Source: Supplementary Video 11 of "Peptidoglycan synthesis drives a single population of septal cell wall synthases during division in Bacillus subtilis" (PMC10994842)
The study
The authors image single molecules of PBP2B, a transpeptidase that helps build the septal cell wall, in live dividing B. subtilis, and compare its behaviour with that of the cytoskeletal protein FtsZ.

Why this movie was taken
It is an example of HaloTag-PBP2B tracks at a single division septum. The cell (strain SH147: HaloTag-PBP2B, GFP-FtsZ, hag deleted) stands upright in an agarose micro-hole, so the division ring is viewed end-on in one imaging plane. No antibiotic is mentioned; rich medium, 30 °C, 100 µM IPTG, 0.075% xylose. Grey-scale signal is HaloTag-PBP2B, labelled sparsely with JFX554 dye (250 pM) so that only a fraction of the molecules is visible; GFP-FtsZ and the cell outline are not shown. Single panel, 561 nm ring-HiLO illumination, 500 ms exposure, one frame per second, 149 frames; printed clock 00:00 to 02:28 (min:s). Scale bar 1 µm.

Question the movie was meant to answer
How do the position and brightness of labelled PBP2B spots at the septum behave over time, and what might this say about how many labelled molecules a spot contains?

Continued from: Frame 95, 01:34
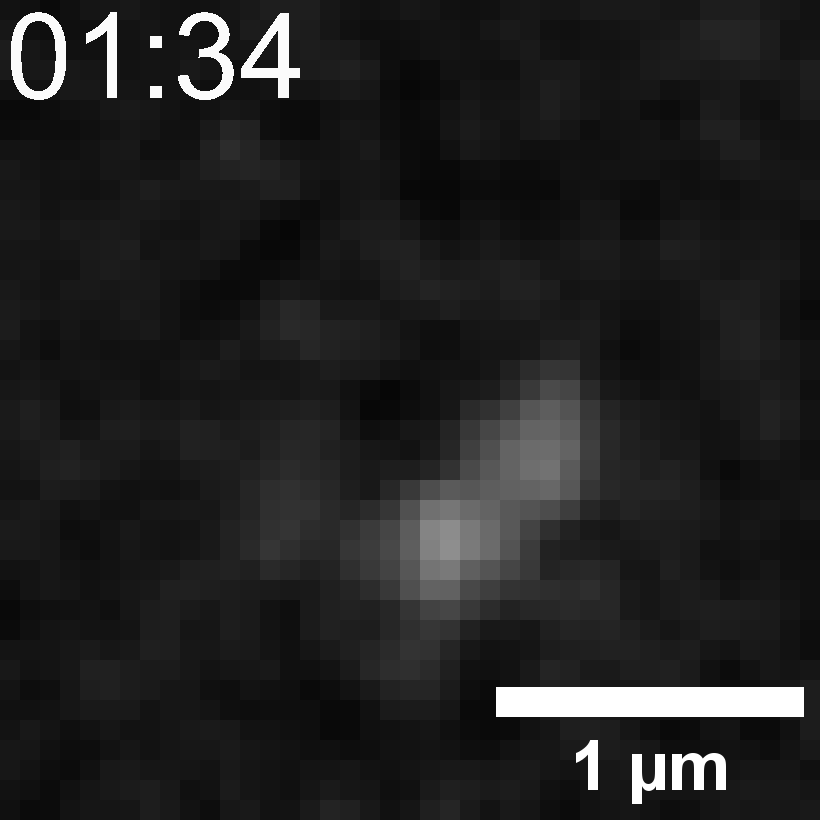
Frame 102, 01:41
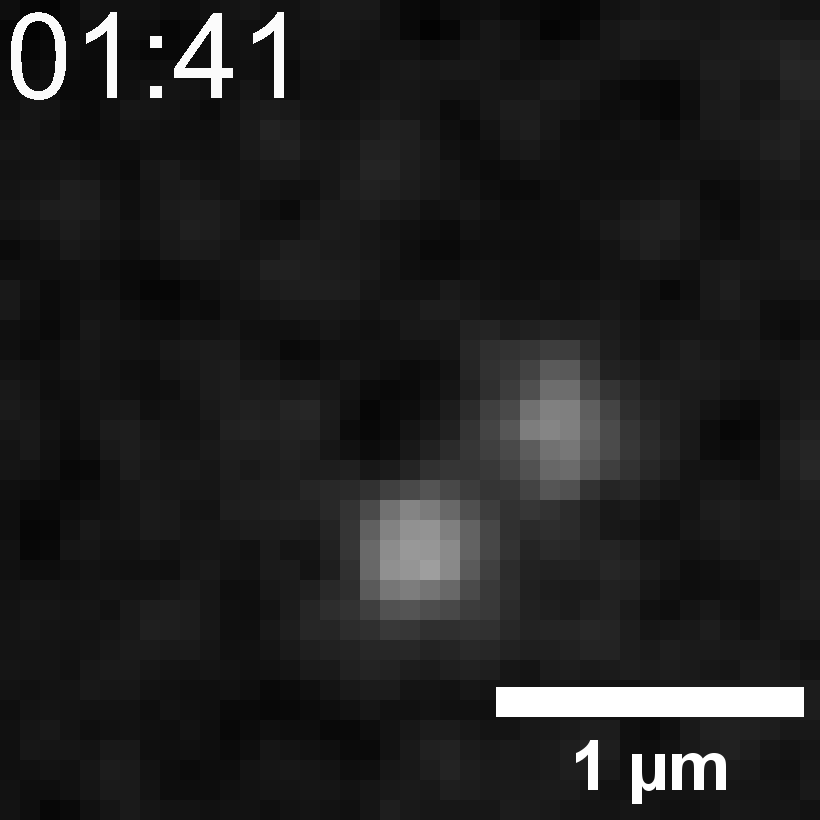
The two synthesis complexes carrying labelled PBP2B keep travelling in opposite directions along the septum, their separation growing steadily from about 0.43 to 0.60 µm in 7 s. Each moves roughly 80–100 nm, or 11–14 nm/s, matching the pace before they separated. One covers its distance evenly and the other mostly after clock 01:39, though such unevenness is near the jitter. Their paths bend slightly the same way around the septum, as expected on a curved leading edge.

With a dark gap now between them, overlapping glow can no longer explain the divergence. Sustained outward movement fits independent complexes inserting peptidoglycan. A head-on passing is unlikely, because no second spot was seen approaching and the two were already about 0.27 µm apart when first separable; a new molecule binding ahead of the original, which then turned back, fits better.

The spots are now of similar brightness, and their fluctuations leave no lasting step. One labelled PBP2B in each is the simplest reading, but still unproven without a final bleaching step. A faint, short-lived band elsewhere at 01:40 could be PBP2B diffusing along the membrane, or just background.

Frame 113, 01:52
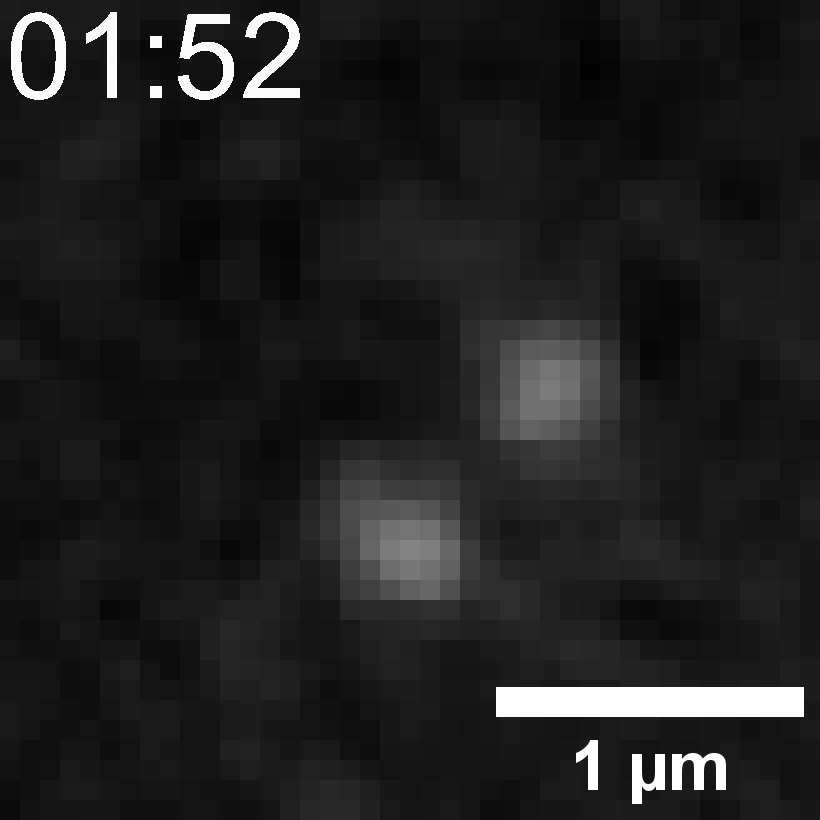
The two labelled PBP2B molecules now behave differently: one keeps advancing while the other nearly stops, although both stay bound at the septum. The advancing one covers about 130 nm in 11 s, roughly 12 nm/s, with a small apparent setback around clock 01:48 that is close to jitter. Its path turns further, as expected for a complex inserting peptidoglycan around a curved septal edge. The other PBP2B shifts only about 50 nm, so it carries little of the widening from 0.60 to 0.70 µm. Its complex may be waiting for lipid II or blocked, and the fact that its neighbour keeps moving makes a stall of the whole septum unlikely.

At 01:52 the slower spot stretches toward where the ring should continue. It may be starting to move, or another labelled PBP2B may be passing; one frame cannot decide. Both spots also dim slightly then, which suggests shared focus or illumination more than bleaching, so the molecule count in each remains unproven.

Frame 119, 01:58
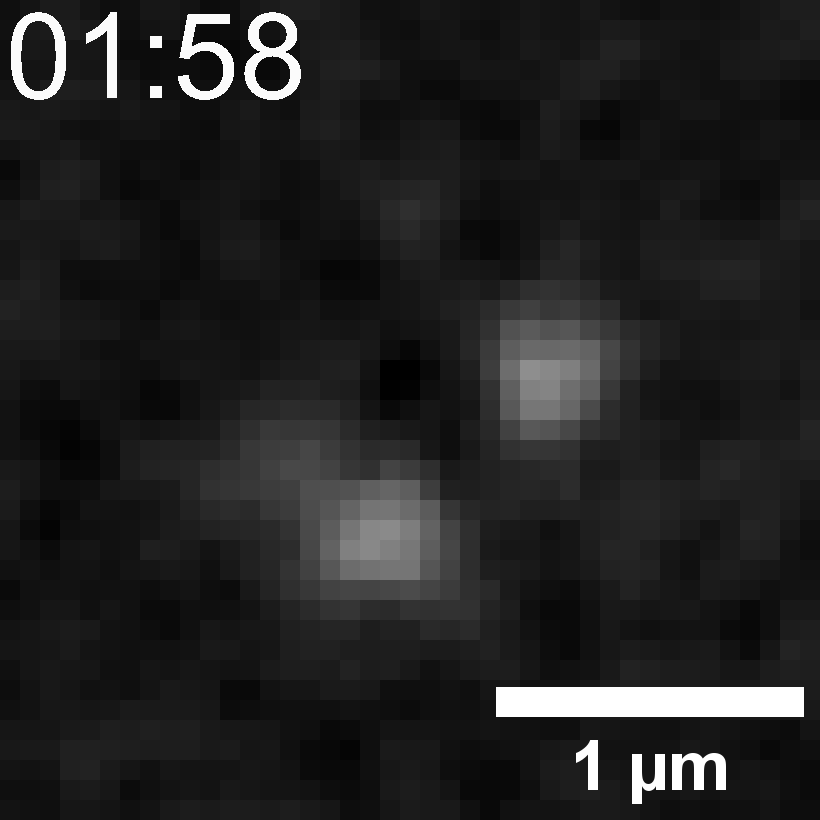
The PBP2B complex that had nearly stopped is travelling again, showing that a pause at this septum can be temporary. Its PBP2B advances about 90–110 nm in 6 s, roughly 15–18 nm/s, in the direction in which it was stretched at clock 01:52. The other PBP2B keeps advancing too, by about 45 nm, or 7 nm/s, somewhat slower than before but beyond jitter, and it stays compact and therefore bound. The two complexes change pace independently, which suggests local limits, such as lipid II supply or an obstacle, rather than a limit on the whole septum.

From 01:56, weak, diffuse signal lies ahead of the faster spot along the ring, about 0.35 µm away by 01:58. It outlasts the earlier one-frame flickers and could be another labelled PBP2B, mobile or out of focus, exploring the septal membrane. Its glow may exaggerate the spot's apparent advance slightly.

Both spots recover from the 01:52 dimming, so no dye was lost then and the molecule count remains open.

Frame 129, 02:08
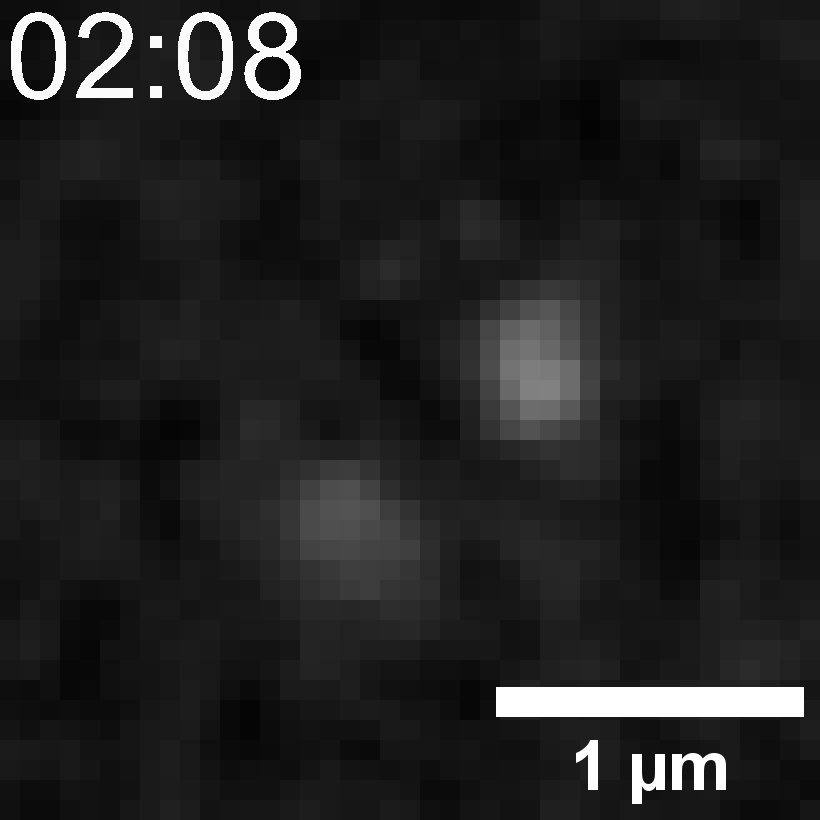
Both labelled PBP2B molecules advance along the septum at first, then both slow. The faster one covers roughly 100 nm by clock 02:05, or about 14 nm/s, then shifts by no more than jitter. The other advances a further 45 nm or so by about 02:03, near 7 nm/s, then shifts less than 20 nm through 02:08 while staying compact and bound. This hold of about 5 s is too short to call a stall; its complex may be waiting for lipid II or blocked, or this may be jitter.

At 02:08 the faster spot is only about half as bright and more diffuse, while its neighbour stays bright and compact, which argues against a shared focus or illumination change. Its dye may have bleached partway through the exposure, or PBP2B may be leaving its complex; local defocus or a blink is also possible, and one frame cannot decide.

The patch ahead of it fades by 02:03 without leaving a stable spot, so any PBP2B there probably did not stay bound.

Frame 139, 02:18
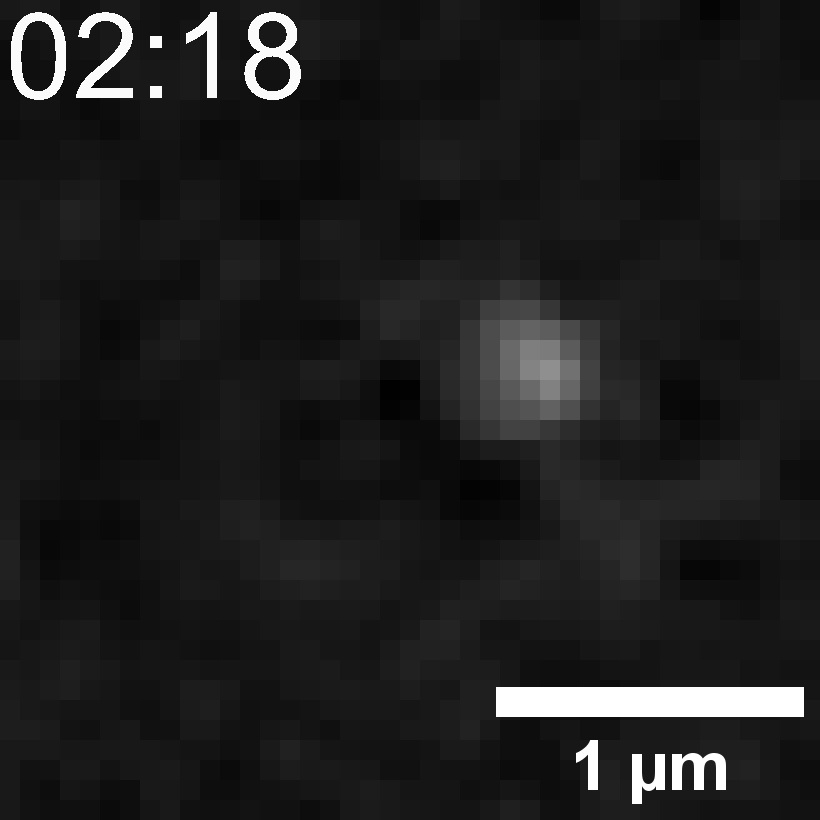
The septum loses one labelled PBP2B from view while the other stays bound and now clearly holds its place. The faster spot was at full brightness at clock 02:07, about half at 02:08, and at background by 02:09. One partial exposure followed by nothing is what a single dye bleaching should give, so that spot probably held one labelled molecule. PBP2B leaving its complex and diffusing away, or a long dark blink, would look similar, and the broadened shape at 02:08 leaves unbinding open. A faint patch nearby at 02:10 is no brighter than other passing flickers.

The remaining PBP2B shows no net movement beyond jitter over 10 s. It has held since about 02:03, some 15 s, time enough to cover about 150 nm at its earlier pace. Its complex may be waiting for lipid II or blocked, or PBP2B may be bound without synthesising. Its brightness fluctuates without a lasting step.

Faint tails beside it at 02:10 and 02:13, and a curved band at 02:15 that may trace the septal edge, could be mobile PBP2B that fails to bind, or background.

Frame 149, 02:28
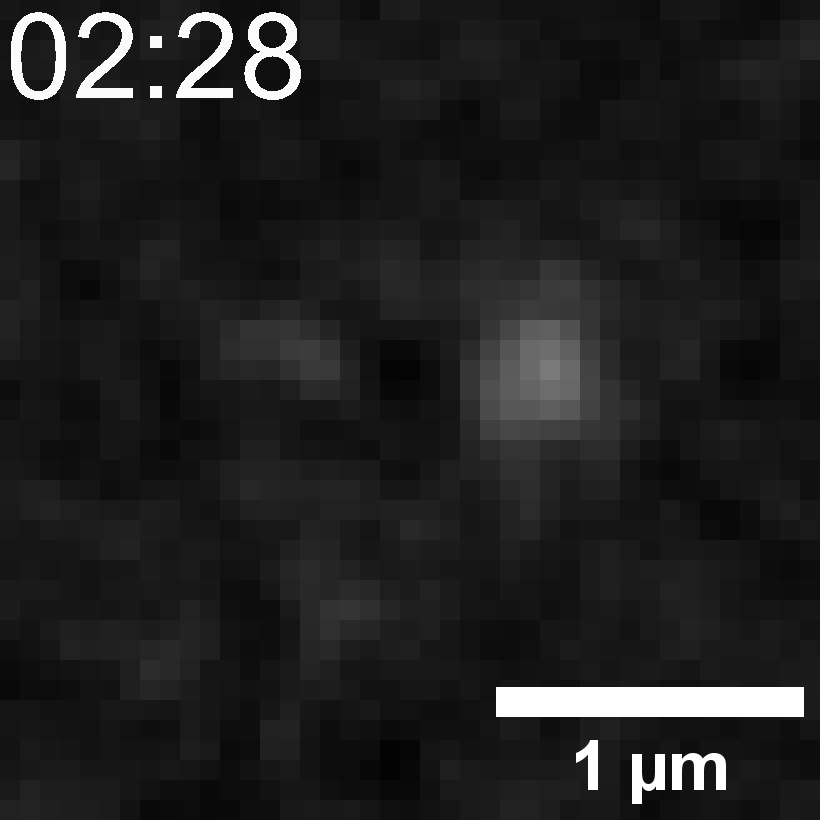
The last visible PBP2B stays bound and stalled at the septum until the recording ends. Its centre ends within about 30 nm of its 02:18 position, close to jitter, so it has now held for about 25 s, time enough to cover some 250 nm at its earlier pace. Any slow backward creep is only about 2 nm/s, small enough to be drift of the cell. This strengthens the reading of a bound, non-synthesising state, perhaps a complex lacking an active partner or blocked by finished wall; a long wait for lipid II is not excluded. The spot stretches at clock 02:20 and 02:23 but becomes rounder again each time, so no second molecule separates from it.

PBP2B is somewhat dimmer at 02:28, too little and too briefly to be a bleaching step. Its level has matched the other single spots throughout, so one labelled molecule is the simplest count, though without a final drop to background it remains unproven.

A faint patch about 0.8 µm away at 02:28, on the opposite side of the ring, could be PBP2B diffusing in the membrane, or background.

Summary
PBP2B, anchored in the membrane, crosslinks new peptidoglycan as the septum grows inward. FtsZ treadmills at a median near 27 nm/s in condensed *B. subtilis* rings (PMC8079713); in *E. coli*, septal synthases making wall move at about 9 nm/s (PMC9525312). All labelled PBP2B here kept to one ring about 0.9 µm across, as expected at a septal edge. Two spots converged from 00:00, each near 12 nm/s, until the dimmer vanished by 00:17. The brighter travelled on at 10–11 nm/s, ending about 0.67 µm from its start at 01:12 (straight line), and lost about half its brightness at 00:26–00:28. At 01:23–01:25 a second molecule appeared about 0.3 µm ahead, and the two moved apart at about 10 nm/s each, reaching 0.7 µm at 01:52. The front one paused briefly, went on, and vanished at 02:08–02:09. The other kept moving until about 02:03, then held still to 02:28. PBP2B thus showed both slow directed movement and a bound, stationary period. The movement is probably driven by synthesis, but FtsZ is not shown and synthesis was not blocked, so this movie alone cannot prove it.

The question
Largely answered. Position: spots move directionally around the ring at roughly 10–12 nm/s for tens of seconds, in both directions, with pauses of several seconds and one hold of about 25 s. Brightness falls into two levels. The first spot began at one level and dropped to just under half at 00:26–00:28 without a jump in position; the lower level matches the neighbour lost at 00:17 and both spots after 01:27. The simplest reading is two labelled molecules, within a few tens of nanometres and travelling together, becoming one, and one molecule in every other spot. The losses at 00:16–00:17 and 02:08–02:09 each took one partial exposure, as a single dye should. Bleaching, blinking and unbinding cannot be fully separated here, and the last spot never reached background, so exact counts remain unproven.

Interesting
1. After 01:25 one PBP2B moved back over septum that the first spot had already crossed. It started where the original was, while the other appeared ahead, so the original probably reversed as a newcomer bound. The opposed motion is clear; the identity is likely but not certain, since a fast hop by the original would look similar. Labelling PBP2B sparsely with two Halo dyes would separate these.

2. One PBP2B stayed bound but nearly still for about 25 s after moving steadily for more than 30 s. This suggests a local limit, such as a lost FtsW partner, lack of lipid II or an obstacle. I am fairly confident of the stall, not of its cause. Imaging FtsW together with PBP2B, and changing lipid II supply, would test these.

3. Two labelled PBP2B molecules seem to have travelled as one spot for the first 26 s. With labelling this sparse, that could be chance, or could mean several PBP2B share one moving complex or cluster. Confidence is moderate for the pair and low for its meaning. Counting how often double-brightness spots occur as the dye dose changes would help.

